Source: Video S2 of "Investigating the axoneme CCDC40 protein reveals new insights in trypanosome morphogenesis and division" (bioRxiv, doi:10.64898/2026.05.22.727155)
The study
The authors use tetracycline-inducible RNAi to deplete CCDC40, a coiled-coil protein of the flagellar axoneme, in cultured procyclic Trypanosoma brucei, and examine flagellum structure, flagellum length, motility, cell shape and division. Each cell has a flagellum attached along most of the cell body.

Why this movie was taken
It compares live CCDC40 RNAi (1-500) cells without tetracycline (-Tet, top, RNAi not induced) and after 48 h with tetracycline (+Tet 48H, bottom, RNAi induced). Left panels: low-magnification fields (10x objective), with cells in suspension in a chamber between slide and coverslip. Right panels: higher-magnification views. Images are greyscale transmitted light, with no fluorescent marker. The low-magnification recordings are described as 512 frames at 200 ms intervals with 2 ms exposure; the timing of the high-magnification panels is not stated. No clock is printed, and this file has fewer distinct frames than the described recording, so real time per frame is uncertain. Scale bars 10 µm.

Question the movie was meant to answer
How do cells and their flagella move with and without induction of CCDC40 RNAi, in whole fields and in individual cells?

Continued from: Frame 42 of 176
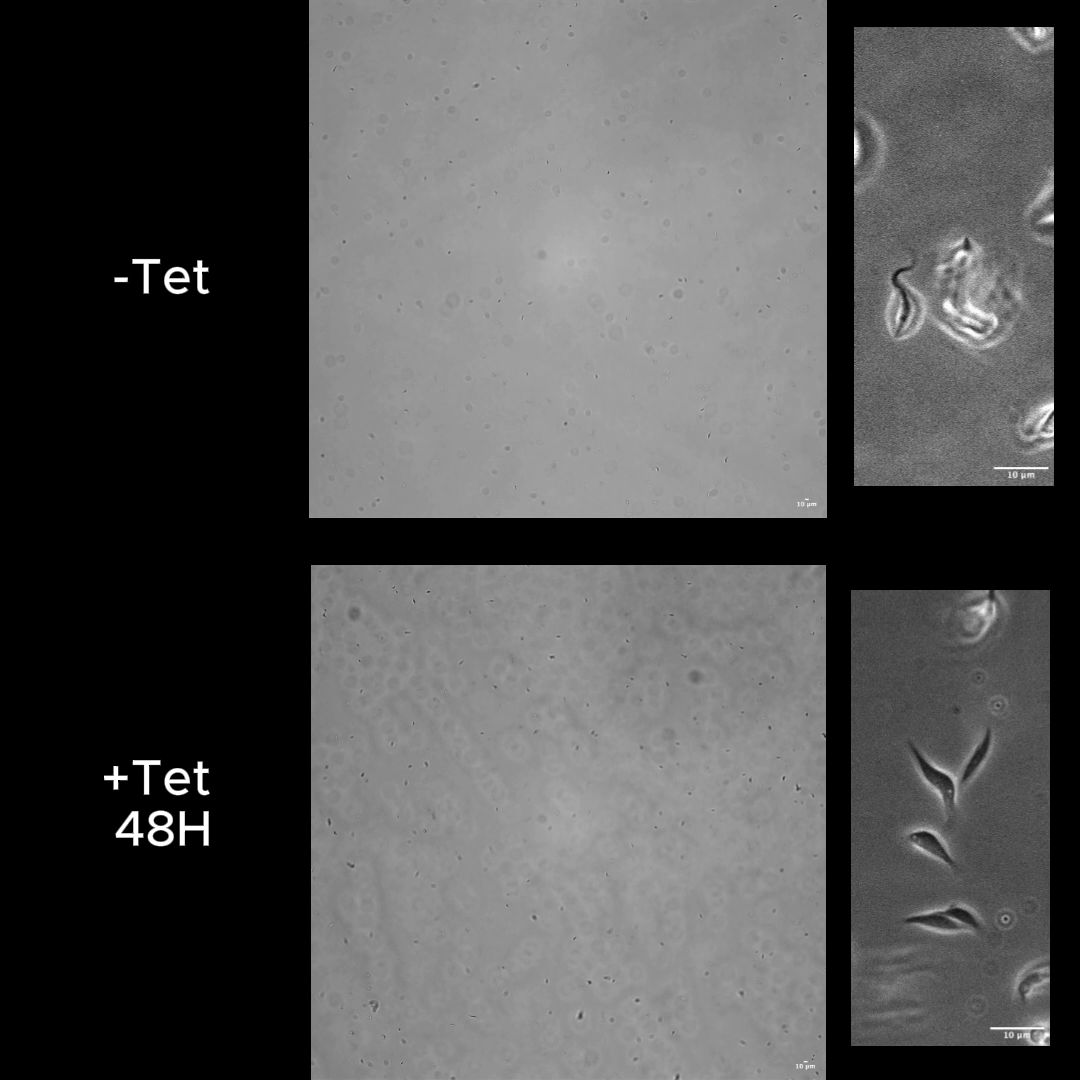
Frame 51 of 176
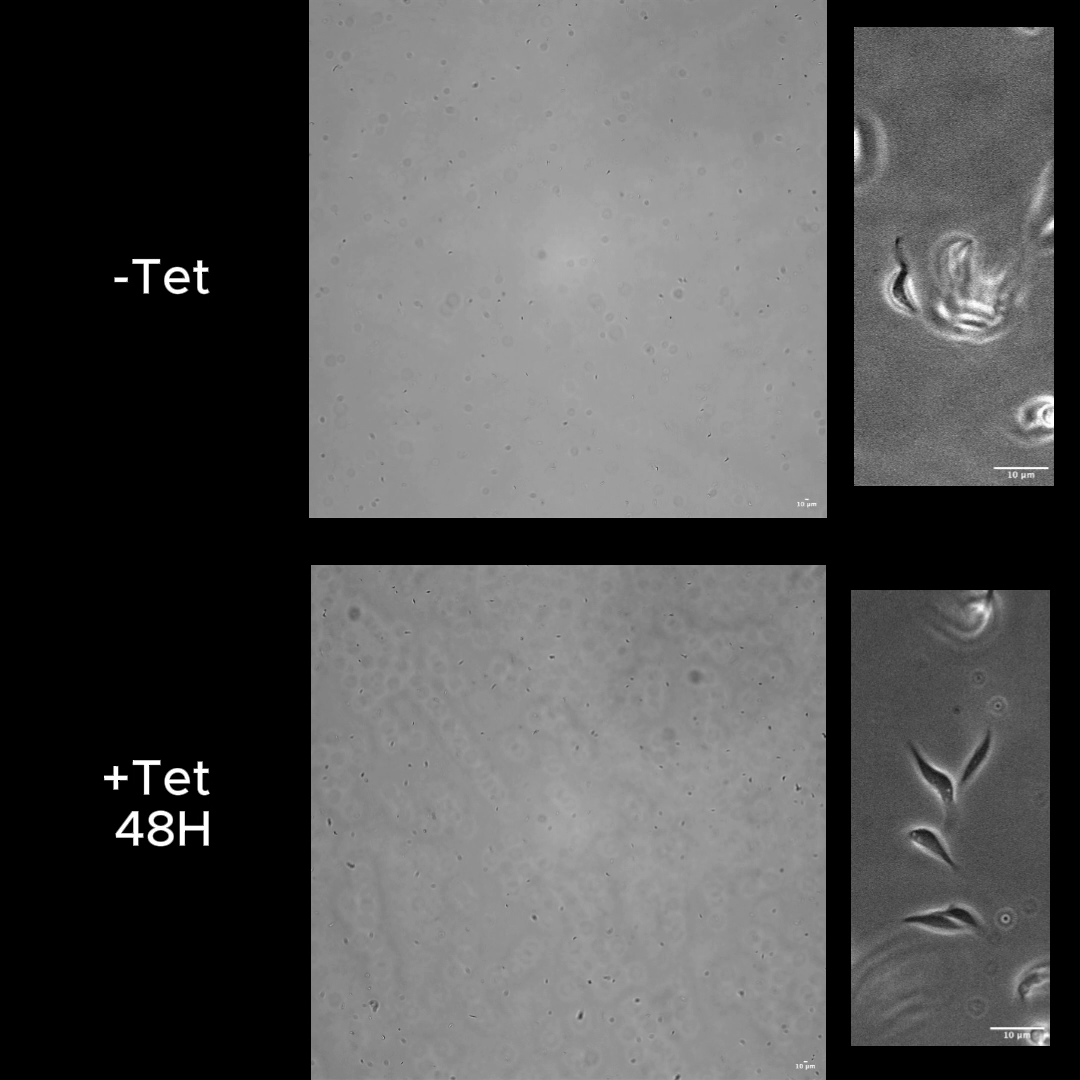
The tracked uninduced cell keeps advancing and turns as it goes, as expected when flagellar bends pull and twist an attached body. It shortens to a compact ring, probably viewed nearly end-on, then lengthens again with its slender probable anterior leading. Both ends now lie farther along its earlier path, the tip by about 3 µm and the rear by about 5 µm, and the posterior has swung to the opposite side. Continued advance through such turns makes sustained swimming likely. The upper-edge cell almost leaves view and the blurred central pair reshapes, but the halo at the opposite edge hardly changes, so not every uninduced cell is visibly active.

The flat CCDC40-depleted cells hold position through both steps; one lower tail fades, perhaps by bending out of focus. Depleted cells above and below the focal plane still change, the upper one opening into a crescent. This mixed behaviour fits residual, poorly propulsive beating, or restraint of the flat cells by the glass. The overlapping bodies remain together. In the wide fields, focused uninduced cells shift by a median of about 1.7 µm against 0.2 µm in induced cells.

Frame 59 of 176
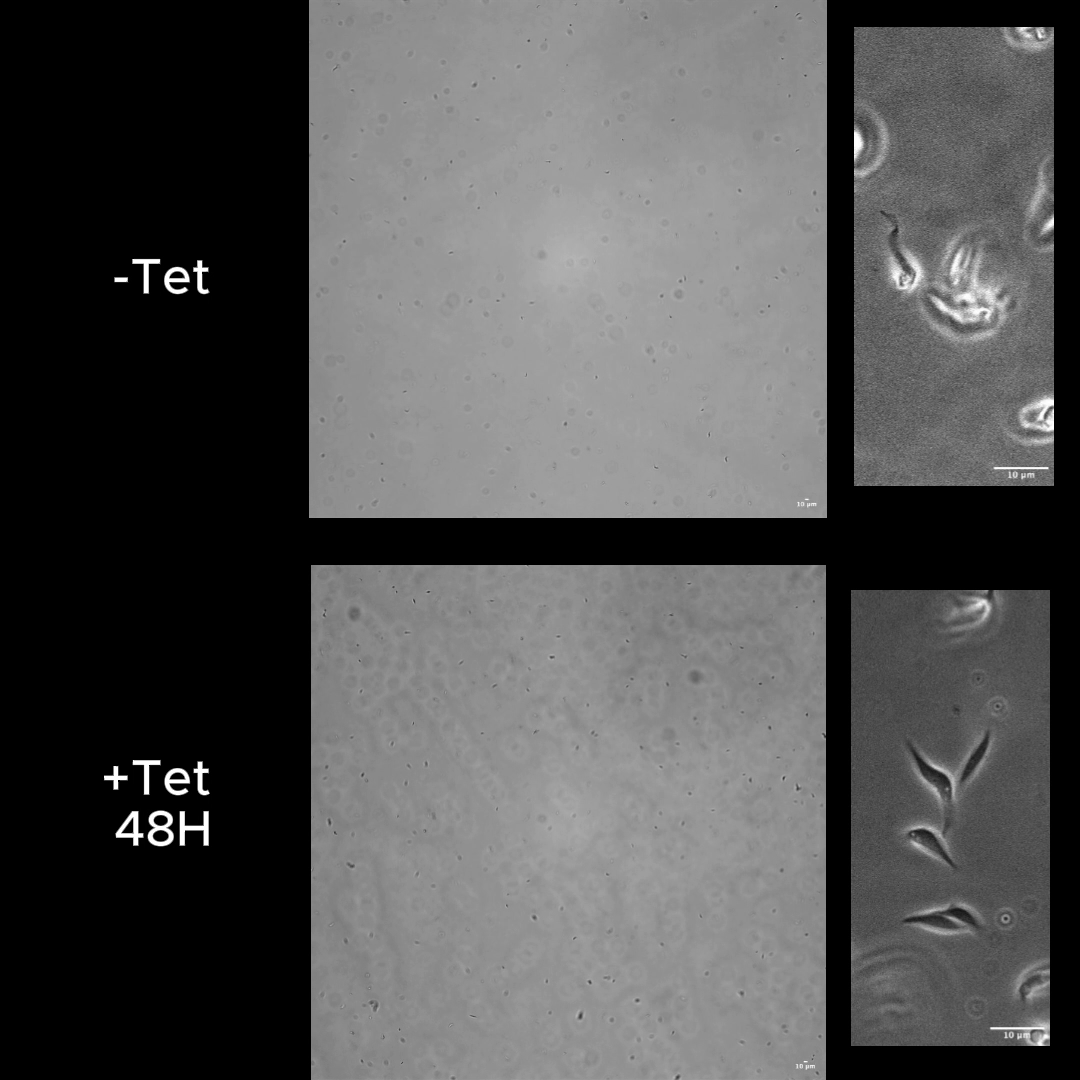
The tracked uninduced cell keeps its probable anterior in the lead, with its flagellum apparently still bending the attached body. Its rear first shortens to a bright, compact profile, probably by tilting toward end-on, while the slender end stays wavy; that end then extends, placing its tip about 6 µm beyond its earlier position. Because the second step moves the tip more than the rear, part of this gain is extension or rotation rather than travel. The neighbouring blurred pair resolves into a clearer curved body, and a cell returns at the upper edge.

After CCDC40 RNAi, the flat cells still do not travel, but the faded lower tail reappears as a long, soft-edged thread, supporting bending in and out of focus rather than loss of that end. The upper-edge cell changes from crescent to streaks, and the lower blurred pattern rearranges, so movement persists without clear propulsion. The overlapping bodies stay together. In the wide fields, the median shift of focused uninduced cells is about 2.4 µm, ten times that of induced cells.

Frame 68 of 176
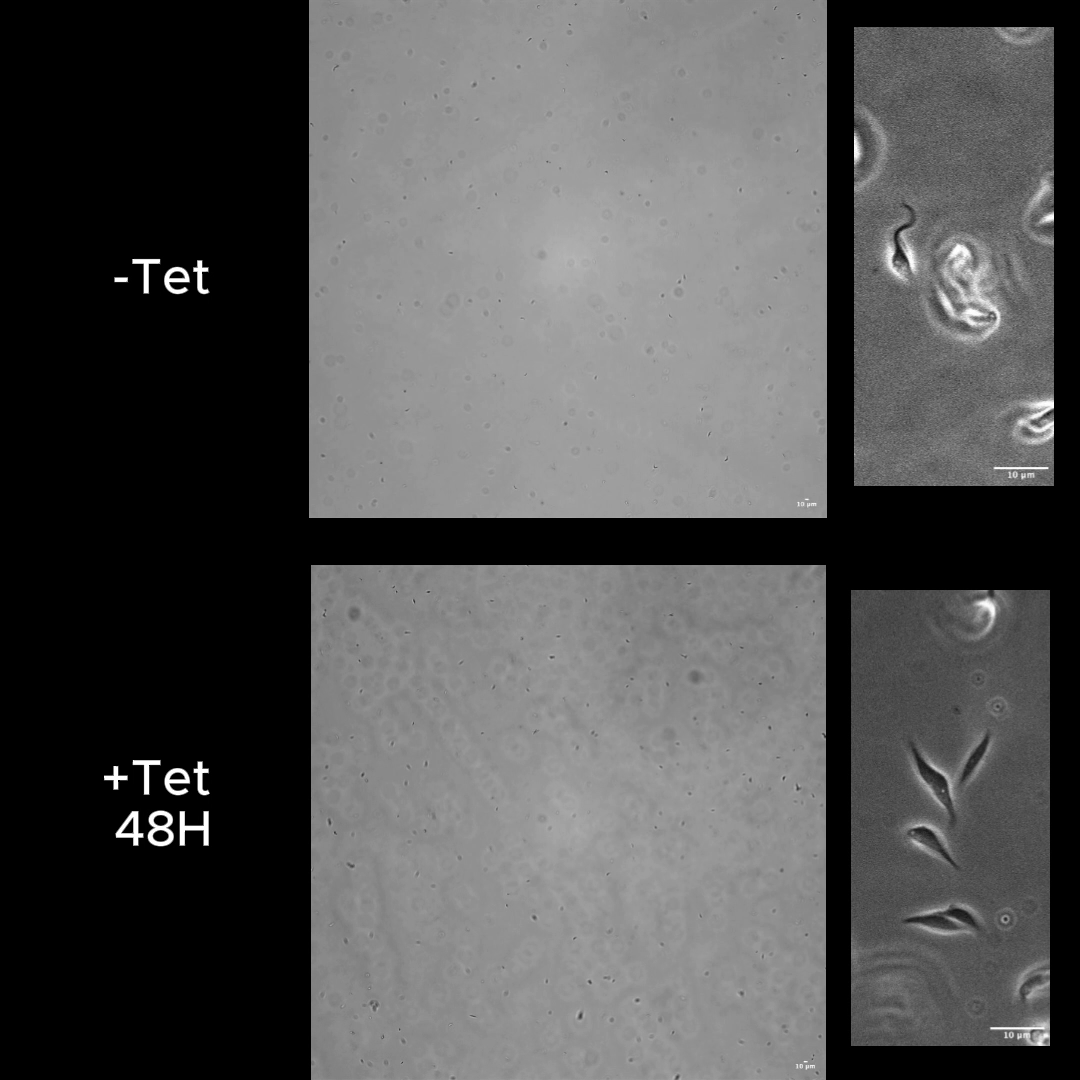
The tracked uninduced cell keeps beating its flagellum but now gains little ground, its rear advancing only about 2 µm. Its compact rear lengthens into a pointed, probable posterior end, then foreshortens again, as a rolling or tilting body would. Meanwhile the slender anterior hooks one way, then curves the opposite way. This reversal supports active bending rather than passive drift, though wave direction remains unresolved. The tip shifts about 4-5 µm, mostly sideways, so strong bending does not always give forward travel. The neighbouring blurred pair and the cell at the lower edge also reshape.

After CCDC40 RNAi, the cell with the long, soft lower tail straightens into a sharper, shorter spindle without leaving its place, probably as a slow bend relaxes or its tail tilts back into focus. The upper-edge cell curls from streaks into a crescent. Depleted cells therefore still deform, but poorly coordinated beating and adhesion both remain possible. The overlapping bodies stay together. In the wide fields, focused uninduced cells shift by a median of about 1.9 µm and induced cells by about 0.2 µm, so the population still moves while this one cell slows.

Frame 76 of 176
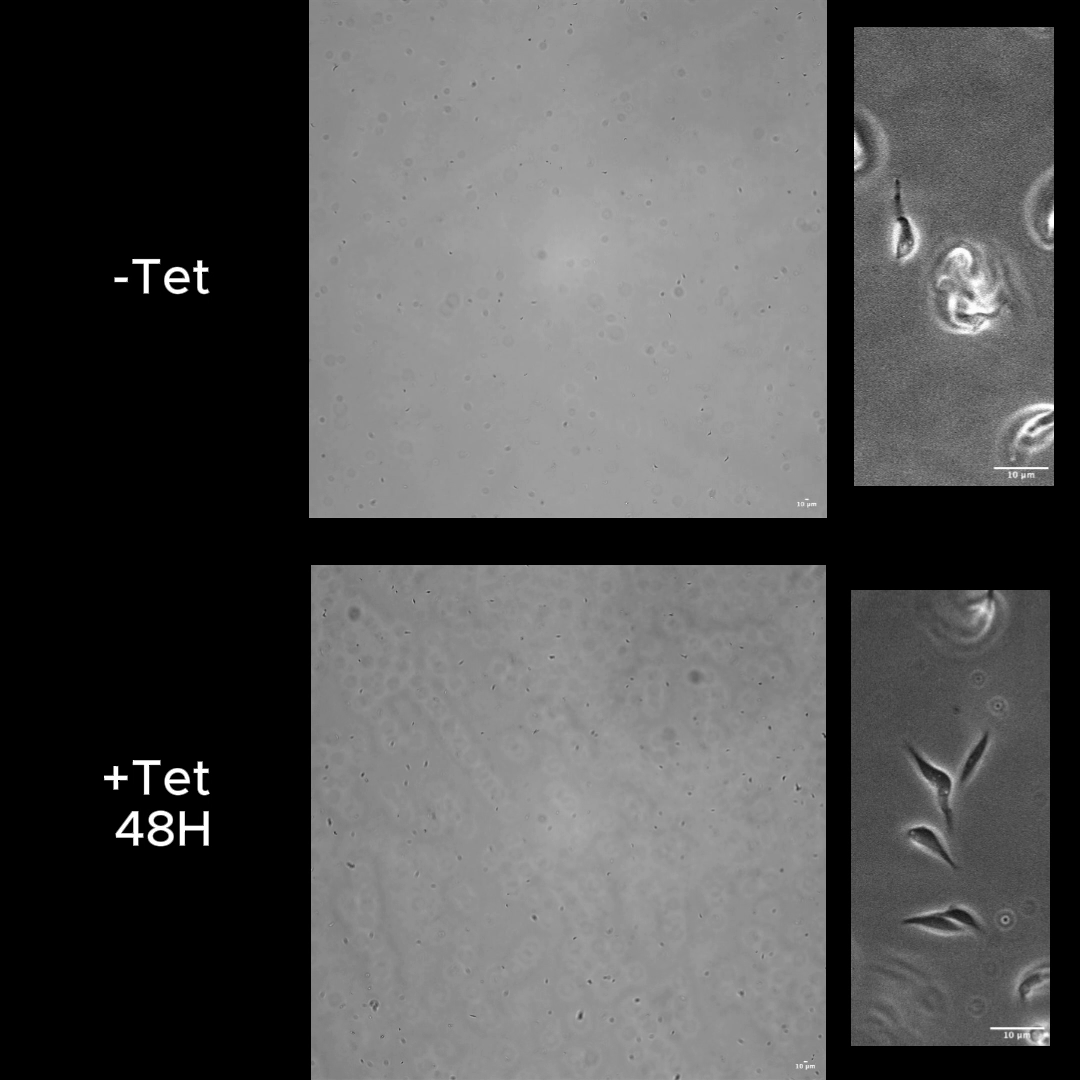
The tracked uninduced cell is moving forward again: its probable anterior tip and its rear both end about 4-5 µm farther along the earlier path, as sustained swimming requires. Its slender end first throws opposite curves and pushes its tip sideways and ahead. In the next step it appears straight and beaded over a narrower body. The cell has probably rolled so that its bends are seen nearly edge-on, in and out of focus, as expected when an attached flagellum twists the body. Its blurred neighbours rearrange mainly in that second step.

After CCDC40 RNAi, the cell that had straightened bends again. Its lower tail drops, then a kink appears near mid-body, so bending is no longer confined to the ends. Repeated bending and straightening suggests residual axonemal activity, yet the cell barely moves, because its beating is poorly coordinated or the glass holds it. The overlapping bodies stay together. In the wide fields, focused uninduced cells shift by a median of about 1.4 µm against 0.2 µm in induced cells.

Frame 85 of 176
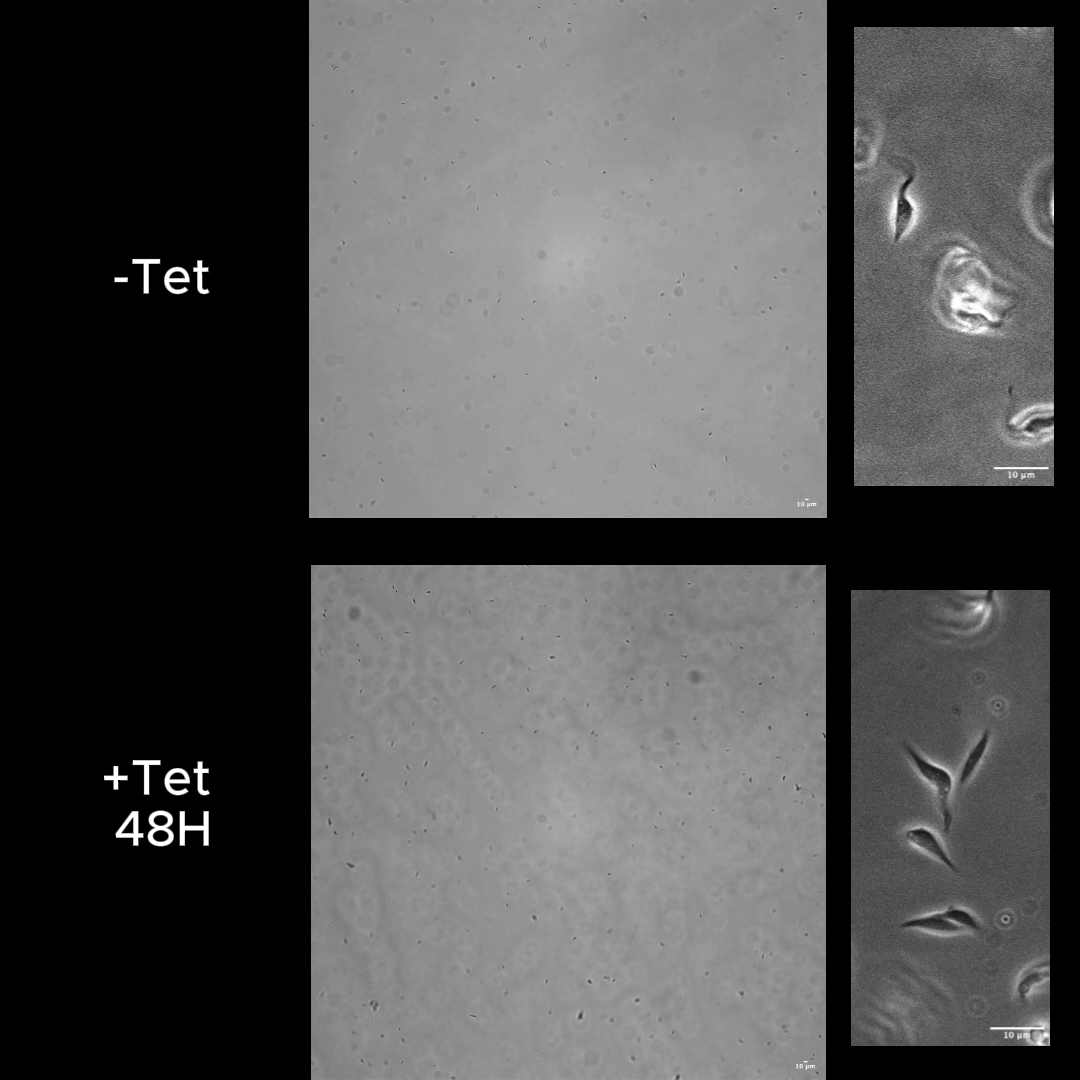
The tracked uninduced cell keeps moving forward: its axoneme bends the slender, probably anterior end while the attached body swings beneath it. The cell first goes from a straight profile to an S, with its pointed posterior thrown about 4 µm sideways toward its blurred neighbour. The posterior then swings back into line as the anterior curls partly out of focus. Both ends finish roughly 3-4 µm farther along the earlier path, so the sideways swing looks like body recoil during progressive swimming, although only two distinct steps are seen. The lower-edge cell extends a thin dark end, probably its flagellar tip coming into focus, and the blurred pair reshapes.

After CCDC40 RNAi, the kinked cell keeps its mid-body bend and shifts its lower tail by less than 1 µm, so its deformation is slow or intermittent here. The blurred lower-corner pattern breaks into finer streaks, so some depleted cells still move. The overlapping bodies stay together. In the wide fields, focused uninduced cells shift by a median of about 2.1 µm, induced cells by about 0.2 µm.

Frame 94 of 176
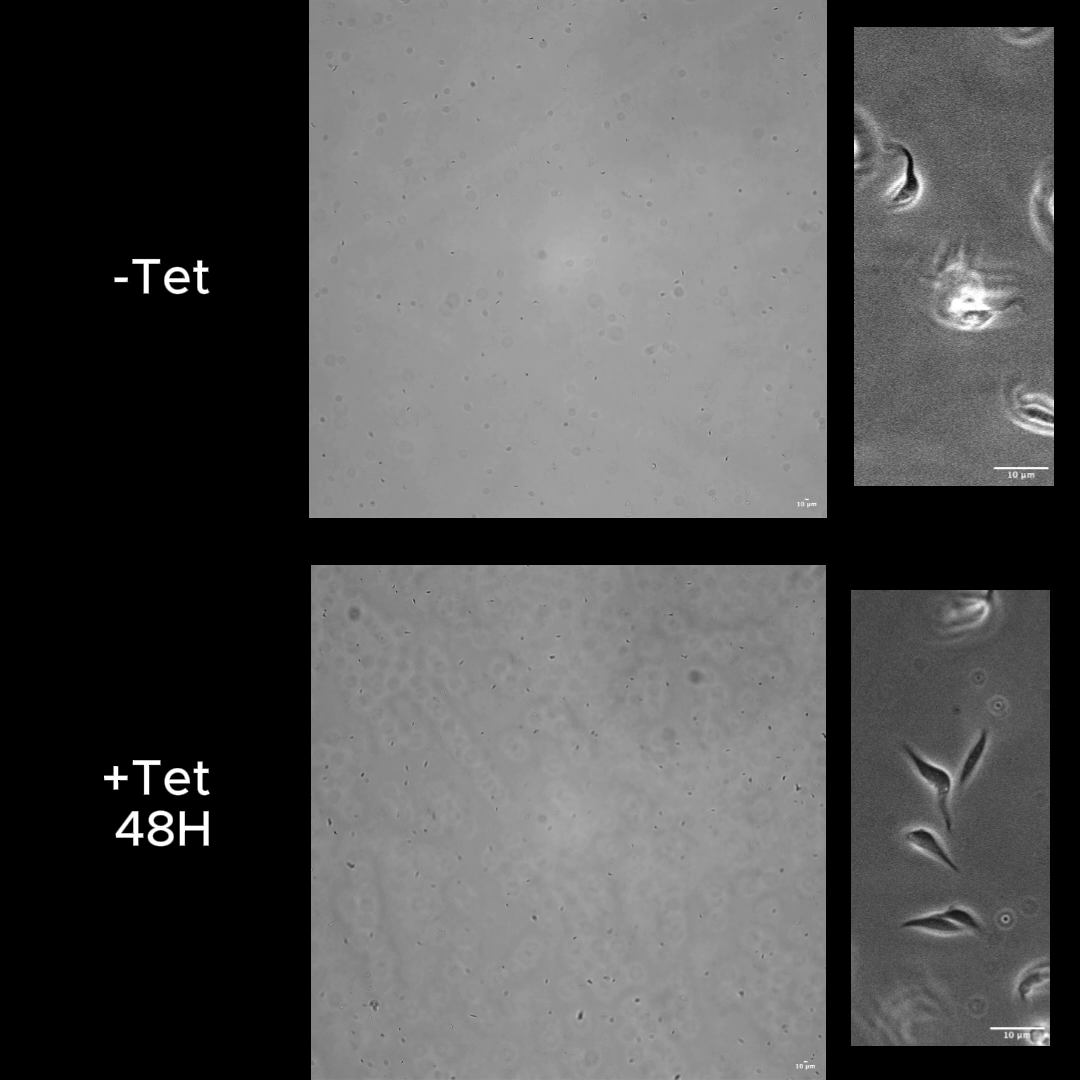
The tracked uninduced cell keeps swimming, with its axoneme bending the slender, probably anterior end and turning the attached body behind it. Over two distinct steps, the body first swings obliquely and shortens while the anterior stands nearly straight. The anterior then arcs into a hook with its tip thrown sideways. The tip ends about 3-4 µm farther along the earlier path and the rear about 6 µm, the larger gain at the rear probably reflecting foreshortening as the body tilts. Advances across repeated bends in opposite directions make simple drift less likely. The central blurred cell puts out a thin dark projection, sharp in the first step and softer but still present in the second, perhaps a flagellar end crossing the focal plane. The lower-edge cell's thin end fades from focus.

After CCDC40 RNAi, the kinked cell keeps its bend and shifts its lower tail by under 1 µm. The upper-edge cell compacts from a fan, so movement persists without evident travel. The overlapping bodies stay together. In the wide fields, focused uninduced cells shift by a median of about 1.7 µm, induced cells by about 0.2 µm.

